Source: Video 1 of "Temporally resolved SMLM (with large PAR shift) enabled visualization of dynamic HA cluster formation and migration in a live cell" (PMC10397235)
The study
The authors shorten the exposure of an sCMOS camera to speed up super-resolution imaging, using mouse NIH3T3 fibroblasts transiently transfected with Dendra2-HA (influenza hemagglutinin fused to a photoactivatable fluorescent protein) as an influenza A model.

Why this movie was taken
It shows raw camera data before background subtraction and localization. Five grey-scale panels, labelled from left to right 5, 30, 50, 30 and 5 ms, are sequential recordings of the same transfected cell played side by side (forward, then reverse order), with about 1 min between recordings. Signal is red fluorescence of Dendra2-HA activated at 405 nm and excited at 561 nm; laser power was set differently for 5 ms. Stated speeds are about 66, 25 and 15 frames per second for 5, 30 and 50 ms, so real time may differ between panels. Whether this cell was fixed or live is not stated. No clock or scale bar.

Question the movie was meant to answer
How does the raw fluorescence signal from the same cell compare across exposure times and recording order?

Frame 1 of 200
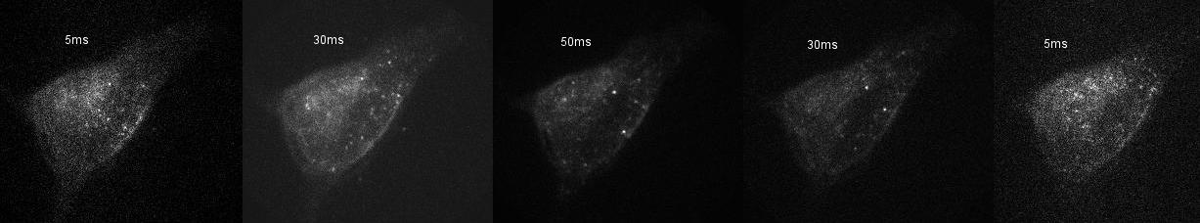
The system is a single NIH3T3 fibroblast making influenza hemagglutinin (HA) fused to Dendra2. In other work, HA folds and trimerizes in the ER, passes through the Golgi and reaches the plasma membrane, where it gathers in clusters that serve viral budding and fusion. Each Dendra2 starts in a green-emitting form. Light at 405 nm cleaves its backbone beside the chromophore, making a red emitter that 561 nm light excites until it blinks off or bleaches. The recordings test how well those brief emissions are captured at different exposures as the same cell's pool is used.

At this first frame, red Dendra2-HA already outlines the cell body and its tapering process in all five recordings. A diffuse haze, strongest over one part of the body, probably comes from many unresolved or out-of-focus molecules, perhaps including HA in internal membranes. One margin is brighter in the first 5 ms panel, as expected where membrane is seen edge-on or HA is enriched. Discrete puncta may be single emitters or small clusters; one frame cannot separate them. The cell keeps the same outline across panels, but grainier 5 ms signal reflects fewer photons, and brightness differences between panels cannot be read as HA abundance.

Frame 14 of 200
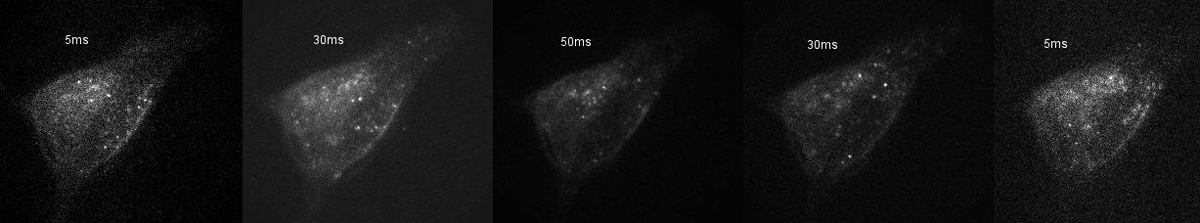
Individual Dendra2 molecules are switching on and off while the HA population they report stays where it is. In the first 5 ms recording, nearly every bright punctum is replaced by others within a few frames, yet the haze over the cell body and the bright margin persist. This turnover favours single molecules or very small groups over stable HA clusters as the source of most puncta. A red Dendra2 probably disappears by entering a dark state or bleaching, while 405 nm light converts new ones; diffusion or movement out of focus could contribute if the cell is alive.

The exception is the brightest event so far, in the upper haze of the second 30 ms recording. One HA site emits for about ten frames (0.4 s at the stated rate) and goes dark; midway, a second site a few pixels away comes on abruptly and is still lit now. Two close sites with overlapping but separate lifetimes point to at least two neighbouring HA molecules in crowded membrane or a small cluster. The haze borders a dimmer rounded zone, probably the nucleus, so perinuclear ER or Golgi HA may contribute to it. No recording shows clear depletion yet, and the cell outline does not move.

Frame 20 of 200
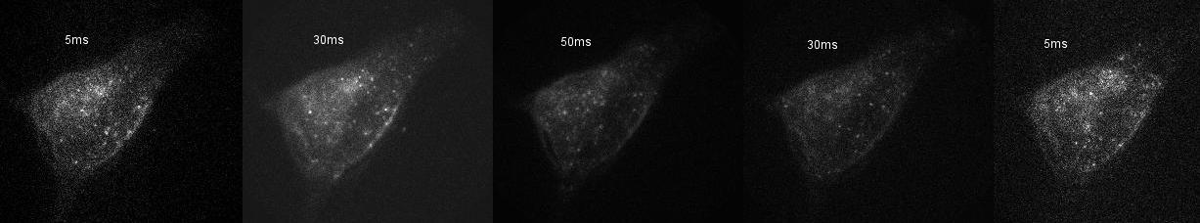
Red Dendra2-HA molecules continue to cycle through brief emission, but two sites at the cell margin stay lit longer than most. In the second 30 ms recording, one bright spot on the margin holds its place for three frames, roughly 0.1 s at the stated rate, and then is gone. It fits a single molecule that stayed on until it went dark or bleached. Such short immobility does not show whether the cell was fixed, because membrane HA often diffuses too slowly to shift visibly in that time.

In the final 5 ms recording, a site near the base of the process stays bright for four frames and then fades. This could be one emitter or neighbouring molecules firing in turn, as clustered HA would. Different stretches of the adjoining margin light up in turn, while the probable nucleus stays dim. Even this last recording still has molecules to activate. The second 30 ms recording ends quieter, but this is within its normal flicker and does not show depletion.

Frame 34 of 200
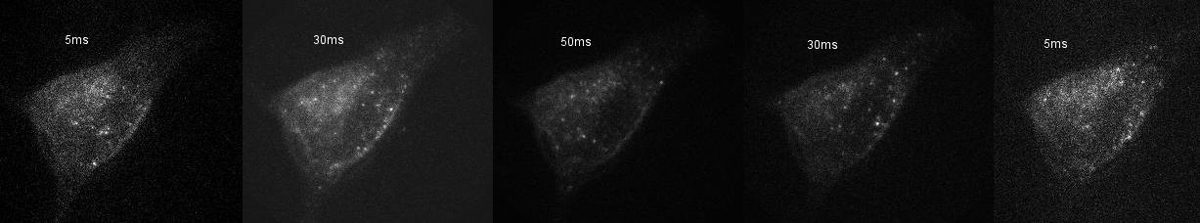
HA-bearing membrane along one cell margin is being sampled repeatedly as different Dendra2 molecules switch on. In the final 5 ms recording, a spot lights near one point on this margin, is dark a few frames later while a neighbouring stretch fires, then returns and is still bright now, elongated along the edge. The whole sequence spans about 0.2 s at the stated rate. Return after darkness fits either one Dendra2 blinking or several close neighbours firing in turn. The elongated signal favours overlapping emitters, as expected if HA is clustered there, but membrane seen edge-on would also crowd molecules together.

The second 30 ms recording, quiet at the last note, regains its strongest emission on the same margin. One site comes on abruptly and stays lit for seven frames, about 0.3 s, flickering between strong and weaker levels, and fades as other margin sites light. The lull was therefore chance in activation and blinking, not exhaustion of the pool. The perinuclear haze and cell outline hold still in all recordings, so the HA distribution shows no visible rearrangement on this timescale.

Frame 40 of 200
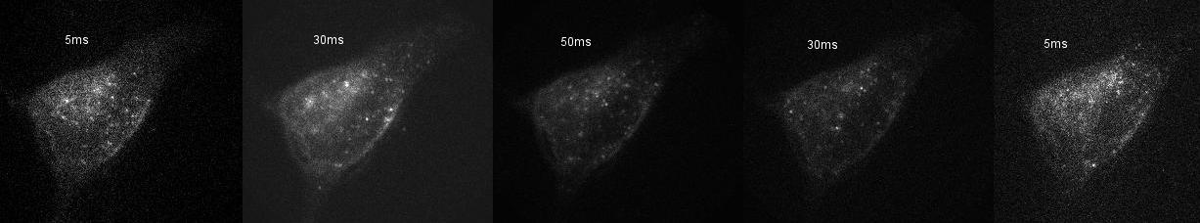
HA in the haze beside the probable nucleus is now yielding its own emitters. In the first 5 ms recording, several Dendra2 molecules light up there almost together, some in a short row at the edge of the dimmer zone. Most of the row fades within one or two frames, about 15-30 ms at the stated rate, while scattered neighbours keep firing. The first 30 ms recording also ends with a bright site in this region. These blinks indicate that the haze contains activatable Dendra2-HA and is not only autofluorescence. The HA could be in ER or Golgi membranes, or in plasma membrane above or below; a single focal plane cannot tell. The row may follow an HA-rich membrane, but chance overlap is possible.

The elongated margin signal in the final 5 ms recording breaks up and goes dark within a few frames, so it was a short run of emission. In the second 30 ms recording, one margin site fires, dims and fires again, fitting blinking or close neighbours. The pool still shows no clear depletion.

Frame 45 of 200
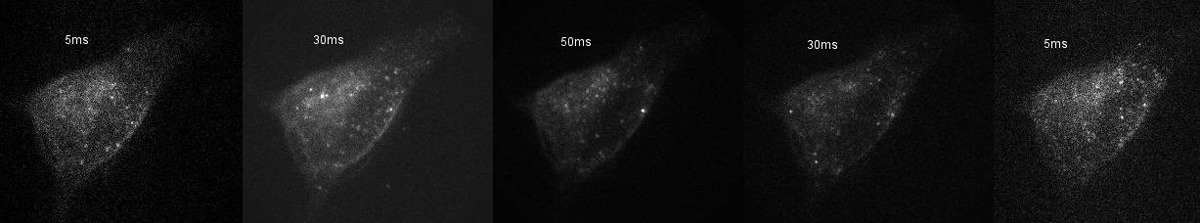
HA sites in several parts of the cell now stay lit or refire while their neighbours turn over. In the first 30 ms recording, two adjacent spots in the haze beside the probable nucleus recur almost without moving. One comes on and holds a nearly constant brightness to the end, five consecutive frames (roughly 0.2 s), while the other goes dark midway and returns. A steady level suggests one long-emitting Dendra2 at the first site; the second could be a blinking molecule or clustered HA. The burst of emitters in that region of the first 5 ms recording has subsided.

At the margin in the 50 ms recording, one site fires strongly for the last two frames. In the final 5 ms recording, a neighbouring stretch fires first, then a second site stays lit for four frames, about 60 ms, briefly appearing double. That favours at least two close Dendra2-HA molecules there, though 5 ms noise limits certainty.

Two spots then light over the dim nuclear zone. Because HA is a membrane protein, these probably lie in plasma membrane or ER above or below the nucleus, not inside it.

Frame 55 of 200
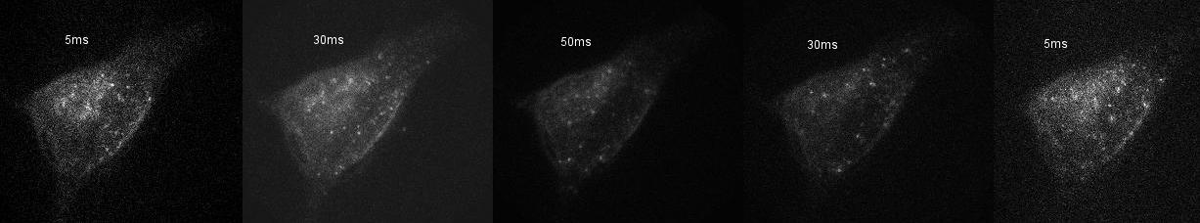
Dendra2-HA at fixed sites is cycling between emitting and dark states, seen most clearly in the pair of spots beside the probable nucleus in the first 30 ms recording. The left spot outshines its partner at first, both are bright again, both go dark, and then both return at the same spacing before fading. The two sites therefore flicker partly independently, and their shared dark spell may be chance. Return to the same places within about 0.3 s favours Dendra2 blinking or small HA clusters over molecules diffusing through, but fixation would also hold HA still.

Along the margin of the same recording, one site dims, refires and weakens, while neighbouring membrane lights in turn. In the second 30 ms recording, two sites on the opposite side of the cell stay lit for about 0.15 s and then go dark; new emitters appear elsewhere. Reactivation still balances loss in every recording, with no clear depletion.

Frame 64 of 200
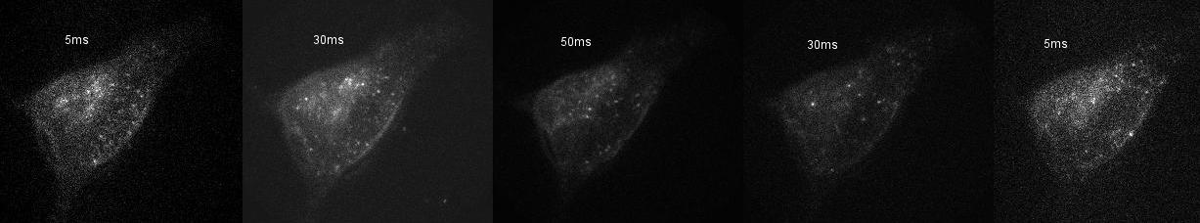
Dendra2-HA at a site in the upper cell body of the second 30 ms recording produces the clearest burst of this interval. The site brightens over a few frames, nearly doubles for three frames as a close neighbour joins it, then drops back to about its earlier level and is still visible, weaker, at the current frame, about 0.35 s at the stated rate. A step up and a matching step down, with an offset neighbour, favour at least two nearby molecules emitting in overlap, as a small HA cluster could produce, though crowding in membrane above or below the focal plane remains possible.

HA along the margin is sampled just as unevenly. In the first 30 ms recording, a group of margin emitters stays active for several frames and then thins, while emission picks up in the haze beside the probable nucleus. One margin site in this group had been emitting in nearly every frame for more than a second and is dark now. This is probably independent switching, not HA moving inward, since no spots travel between the regions. In the final 5 ms recording, a short chain lights on the margin and one member then brightens, while the continuous margin signal persists. Activatable HA therefore remains even in this last recording.

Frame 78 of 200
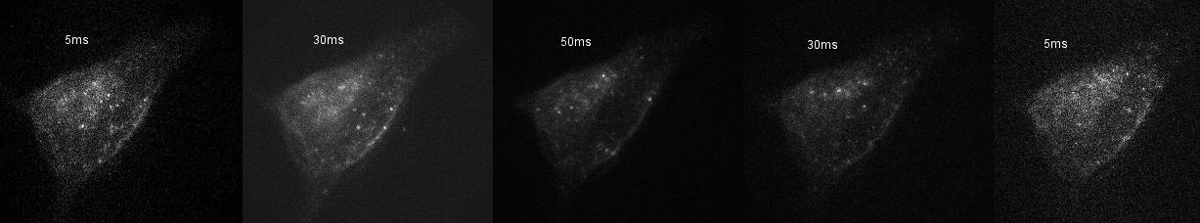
Dendra2-HA is firing in short local groups, now most clearly in the 50 ms recording. Two or three close neighbours on the lower margin light almost together, while a straight, elongated patch brightens in the haze beside the probable nucleus. The patch and most of the margin group fade within about five frames, roughly 0.3 s at the stated rate, but one margin site was already lit before the burst and is still emitting now. Separate peaks and separate lifetimes at the margin favour several HA molecules close together. The patch may follow an HA-rich internal membrane, but a 50 ms exposure can also merge blinks from unrelated neighbours.

In the final 5 ms recording, two margin sites shine together, both go dark, and then one returns at its old place beside a new, slightly offset emitter. The faint continuous margin stays visible throughout, so HA remains in that membrane while individual reporters switch off. In the second 30 ms recording, a site on the same margin refires in three runs, and three emitters in the upper body are now lit in a row. Blinking or small HA clusters explain this better than moving HA. The pool shows no clear depletion.

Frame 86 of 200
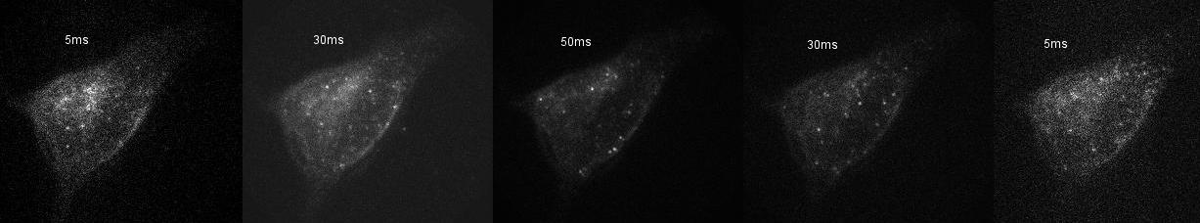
Single Dendra2-HA sites differ widely in how long they emit, and two recordings now give clear long-lived examples. In the first 5 ms recording, one spot near the lower edge of the perinuclear haze holds its place and a steady brightness through most of the interval and dims only at the end, over about 0.14 s at the stated rate. In the second 30 ms recording, two spots a few pixels apart at the upper edge of the probable nucleus come on one frame apart and keep the same spacing for about 0.3 s, until one of them goes dark. Steady levels fit single long-emitting Dendra2 molecules, and a fixed spacing means these two did not drift apart. Elsewhere in the first 5 ms recording, a stretch of margin brightens briefly and then a patch of haze does; nothing travels between them, so independent switching is likelier than transport.

In the 50 ms recording, the lower-margin group seen at the last note never falls fully silent: its persistent site weakens and goes dark only after a close neighbour has come on, and another then joins in. This supports repeated sampling of HA-rich membrane. The row of three emitters in the second 30 ms recording went dark almost at once, so it was a transient coincidence or cluster burst. Outline and haze persist, without clear depletion.

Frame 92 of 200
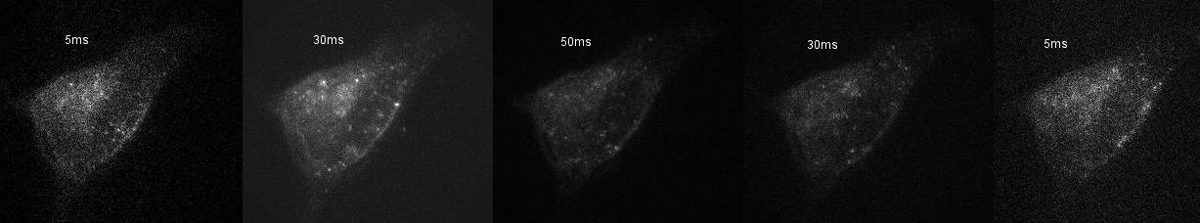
Dendra2-HA in the perinuclear haze of the first 5 ms recording produces a slower burst than most. One site brightens over two or three frames, peaks as a broad patch, then fades into the haze by the current frame, within about 0.1 s at the stated rate. Its breadth and gradual rise favour several close molecules firing in overlap, perhaps on an HA-rich internal membrane, but one out-of-focus emitter would also look spread out. As it fades, a small group lights just inside the opposite margin, first as one spot and then as several. No spots cross between the two regions, so separate activation is likelier than HA transport.

In the first 30 ms recording, a margin site stays lit or refires through most of the interval, about 0.2 s, fitting a blinking Dendra2 or close neighbours. The 50 ms recording loses most of its strong emitters and is still quiet, but weaker spots persist and earlier lulls recovered, so this does not yet show depletion.

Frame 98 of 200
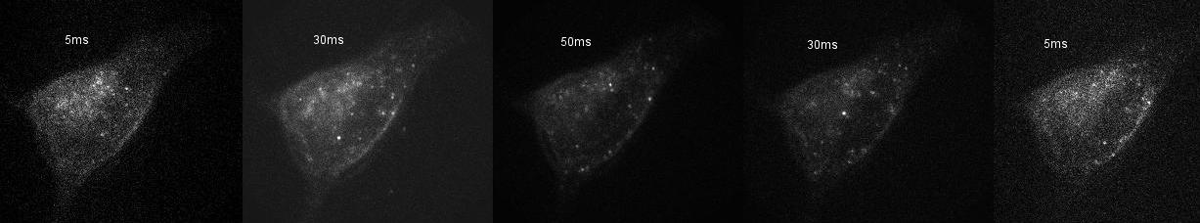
Dendra2-HA along the margin in the final 5 ms recording goes from patchy to extended emission. The lower-margin patch lit at the last note persists for two frames and fades, leaving only the faint continuous edge. One spot then fires low on the margin, and by the current frame emitters line much of that edge. Because the edge does not move, this is probably several molecules in HA-rich membrane switching on close together, not HA newly arriving; edge-on membrane would help crowd them.

The 50 ms recording has regained strong emitters in the upper body and at the margin, so its lull was a chance dip and not depletion. In the second 30 ms recording, a patch in the upper body brightens, dims and recurs at the same place, fitting a small HA cluster or crowded membrane. Bright spots over or beside the probable nucleus in both 30 ms recordings most likely lie in membrane above or below it.

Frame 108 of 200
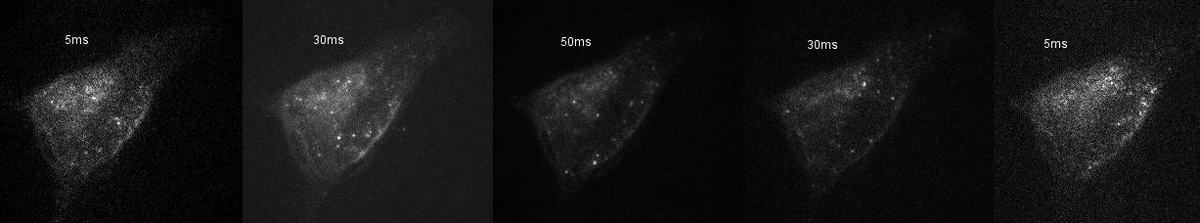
Dendra2-HA is keeping a few fixed membrane sites lit while most emitters around them turn over. In the first 30 ms recording, the longest is a site in the lower cell body that comes on abruptly at the start of the interval and is lit at a steady level in every frame since, about 0.4 s at the stated rate. Close emitters appear beside it later and are still present, fitting overlapping emission from neighbouring HA. On the margin of the same recording, a site fires, is dark for one frame, fires again for three at the same place, and is gone now, which fits one blinking Dendra2. In the second 30 ms recording, a margin site stays lit through the early frames and goes dark, and later a site at the opposite corner of the cell persists.

The extended margin emission in the final 5 ms recording fades within two frames. A short lower stretch then fires, and by now several emitters crowd the upper margin. With no spot tracked between these stretches, independent switching in HA-rich membrane is likelier than HA sliding along the edge. The lower margin in the 50 ms recording also fires, quiets and fires again, so activatable molecules remain there, without clear depletion.

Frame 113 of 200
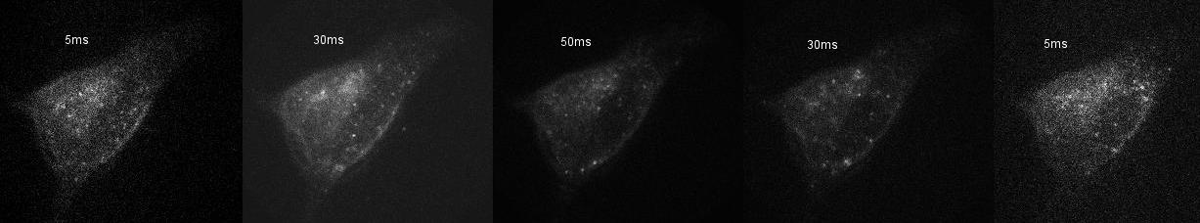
Dendra2-HA sites in the same part of the cell are switching off independently. In the first 30 ms recording, a loose group carried over in the lower cell body starts with several emitters. The others go dark over the first few frames, while one holds its place and its brightness for all six, about 0.2 s at the stated rate, and is still lit. This is the site that has been on since early in the previous interval. It favours at least three separate molecules or small clusters over one shifting source, and a steady level over so many frames is what a single Dendra2 that has not yet blinked or bleached would give.

In the 50 ms recording, a lower-margin site goes dark as another site farther along the margin fires for about three frames, then emission returns near the old position roughly 0.3 s later. Blinking or close HA molecules fit this.

In the final 5 ms recording, emission along the upper margin thins, returns, then appears near the process base, with an intervening burst in the perinuclear haze and lower margin. No emitter is traceable between them, so this supports independent switching, again without clear depletion.

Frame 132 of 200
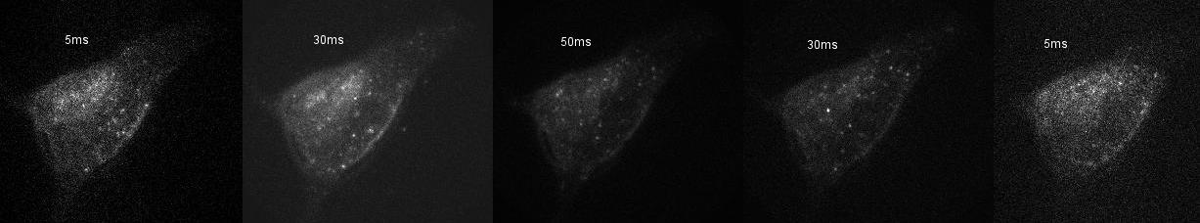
Dendra2-HA at fixed sites is emitting far longer than its neighbours. In the first 30 ms recording, the lower-body site left lit at the last note stays on in every frame and then goes dark in a single step just before the end; it emitted without a break for 34 frames, about 1.4 s at the stated rate. In the second 30 ms recording, a spot in the haze beside the dim, probably nuclear zone switches on abruptly and is lit in all eleven frames up to now, over 0.4 s. A steady level with a one-step start or end is the signature of one molecule, so these are probably single slow-bleaching Dendra2. The first site wandered by only a fraction of its own blurred width, less than a freely diffusing membrane protein would be expected to, so that HA was probably fixed or tightly confined.

The 50 ms recording shows the opposite behaviour: a site at the lowest part of the margin flickers strongly, dropping out for single frames and returning over about 1 s before going dark. Blinking or a few close HA molecules fit this. A site at the process base meanwhile stays lit for nine frames, about 0.6 s.

In the first 5 ms recording, several emitters light together between the dim zone and the margin, then weaken, while a spot near the lower corner holds for a few frames. The final 5 ms recording ends with a quieter margin, but earlier lulls recovered, so this does not yet show depletion.

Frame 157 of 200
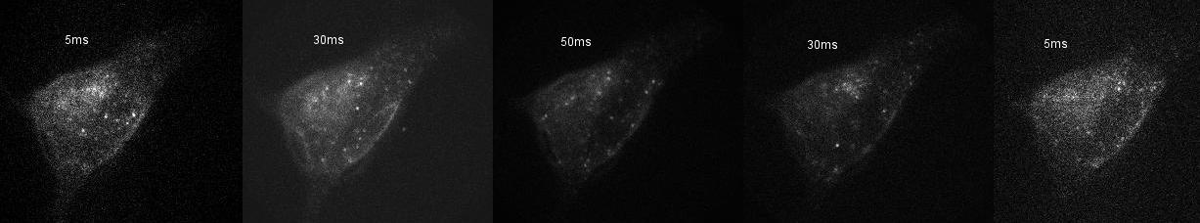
Dendra2-HA in the final 5 ms recording recovers from the lull at the last note, so that dip was chance switching and not loss of the pool. Within about 0.12 s at the stated rate, emitters appear across the cell body, and then a long stretch of margin lights around one strong site. The margin next becomes patchier, while a site at the upper edge of the probable nucleus is lit in successive views. It now appears as a close pair, favouring at least two neighbouring HA molecules, within the limits of 5 ms noise.

In the second 30 ms recording, the long-lived site beside the dim zone stays on in every frame for about another 0.4 s and then goes dark in one step, after roughly 0.8 s of steady emission in all. That is what a single Dendra2 does when it bleaches or enters a long dark state. A weaker site at the lower corner of the cell is lit in almost every frame and is still on. A different group later fires in the upper-body haze, probably from HA-rich or overlapping membranes. Lower-margin HA in the 50 ms recording also fires again before quieting. Outline and haze still hold, without clear depletion.

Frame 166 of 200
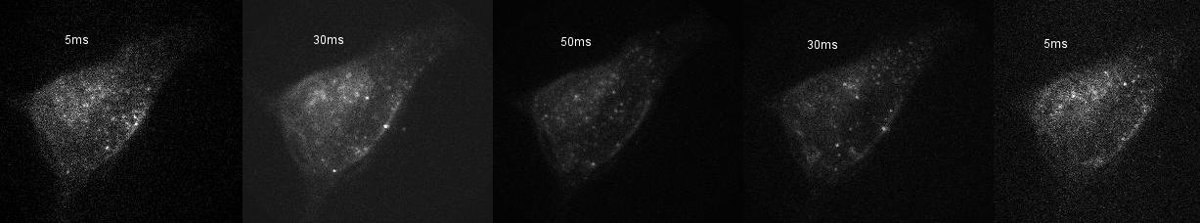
Dendra2-HA along one short stretch of the upper margin in the first 5 ms recording stays active throughout the interval, about 0.14 s at the stated rate. One or more emitters light there in every view, but the peak shifts among close positions and often looks double. This favours several neighbouring molecules taking turns in HA-rich or edge-on membrane over a single travelling HA. Above it, a site at the edge of the perinuclear haze holds its exact place for a few views and then goes dark, as a single Dendra2 could.

In the second 30 ms recording, a lower-body site stays lit in every frame, about 0.4 s, at a steady level at first and weaker near the end; a neighbour joins it for part of that time. One long-emitting Dendra2 with a separate molecule beside it fits this. A margin site there is also lit through the last five frames.

The final 5 ms margin fires as a group, quiets within a frame or two, and partly refires. Emission is now strongest in the upper-body haze, without emitters traceable between the two regions. Two strong margin emitters in the first 30 ms recording have just appeared, so activation continues without clear depletion.

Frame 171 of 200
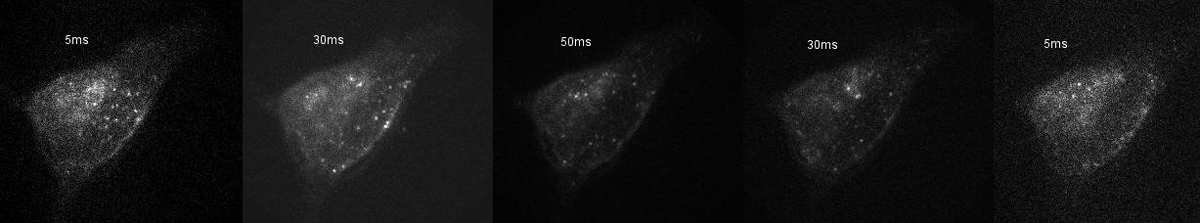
Dendra2-HA emission in the first 5 ms recording shifts from the upper margin to membrane farther inside the cell. The margin group still fires for two frames, then thins to one or two sites. Meanwhile a patch of perinuclear haze brightens over about three frames (roughly 45 ms at the stated rate), and scattered emitters appear over the dim, probably nuclear zone. These likely lie in membrane above or below the nucleus. No spot travels between the regions, so this is probably independent switching. The patch could be several HA molecules in an internal membrane, or out-of-focus light.

Low on the same margin, one site holds its place for five frames, about 75 ms, and is dark by now, fitting one slow-bleaching or blinking Dendra2.

In the second 30 ms recording, two close upper-body sites peak at different times and now shine together, favouring at least two neighbouring HA molecules. The strong margin site in the first 30 ms recording dims and refires, fitting blinking or close neighbours. Activation continues without clear depletion.

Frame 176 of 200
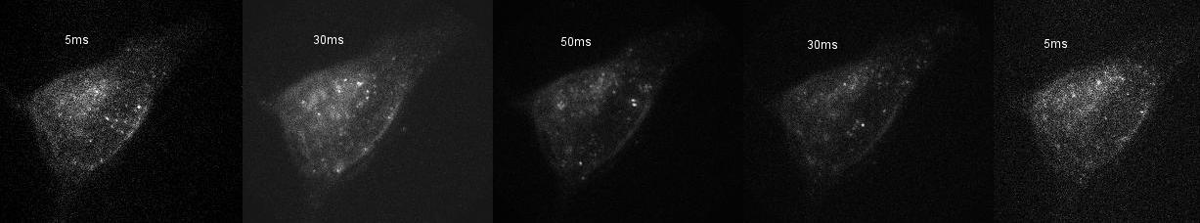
Dendra2-HA molecules over or beside the probable nucleus now show how long one HA site can stay visible while others turn over. In the first 5 ms recording, a spot in the dim zone, weak at the last note, brightens and keeps its place in every view until now, about 75 ms at the stated rate. It often looks elongated or double, so two close molecules are plausible, although 5 ms noise can distort its shape. The perinuclear patch above it fades within a few frames. Fresh emitters now appear between the long-lived spot and the margin. In the final 5 ms recording, another spot over the nuclear zone switches on early in the interval and is lit in every frame since.

In the 50 ms recording, a haze site holds still for four frames, roughly 0.25 s, and goes dark; a close pair then fires near the margin. In the first 30 ms recording, several emitters just inside the margin persist for about three frames and then vanish nearly together, leaving the continuous edge visible. Individual reporters are being lost from view while the HA-bearing membrane stays put. The upper-body pair in the second 30 ms recording also fades, but new sites replace it.

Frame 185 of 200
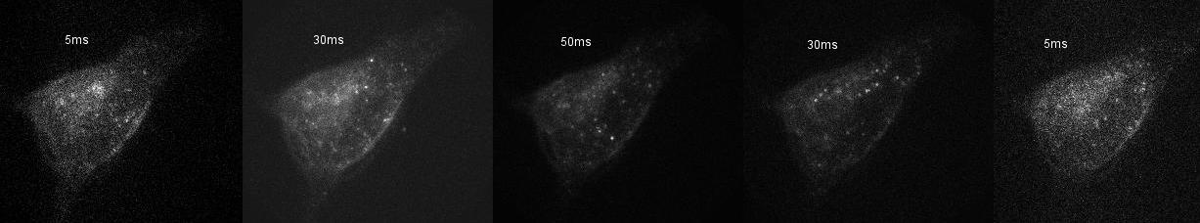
Dendra2-HA along the margin in the final 5 ms recording fires as a chain and then goes quiet. Several separate emitters line the edge for about four frames, roughly 60 ms at the stated rate, with the active sites changing between views. They thin until mainly the faint continuous edge remains. Independent switching in HA-rich or edge-on membrane explains this without movement.

In the second 30 ms recording, a loose row in the upper body lights, weakens, and is now strong from the haze toward the process base. Because that band recurs, it probably follows HA-rich or overlapping membrane, though internal and surface HA cannot be separated.

The emitters between the nucleus and margin in the first 5 ms recording go dark within a few frames and others replace them nearer the margin, while a broad haze patch brightens.

The spot over the nuclear zone that switched on in the final recording during the last interval is still lit, about 0.2 s in all, without moving. It was dark before that and is blurred like its neighbours, so it is an emitter and not a faulty camera pixel, probably one long-lived Dendra2 or a few close HA molecules in membrane above or below the nucleus. Activation continues without clear depletion.

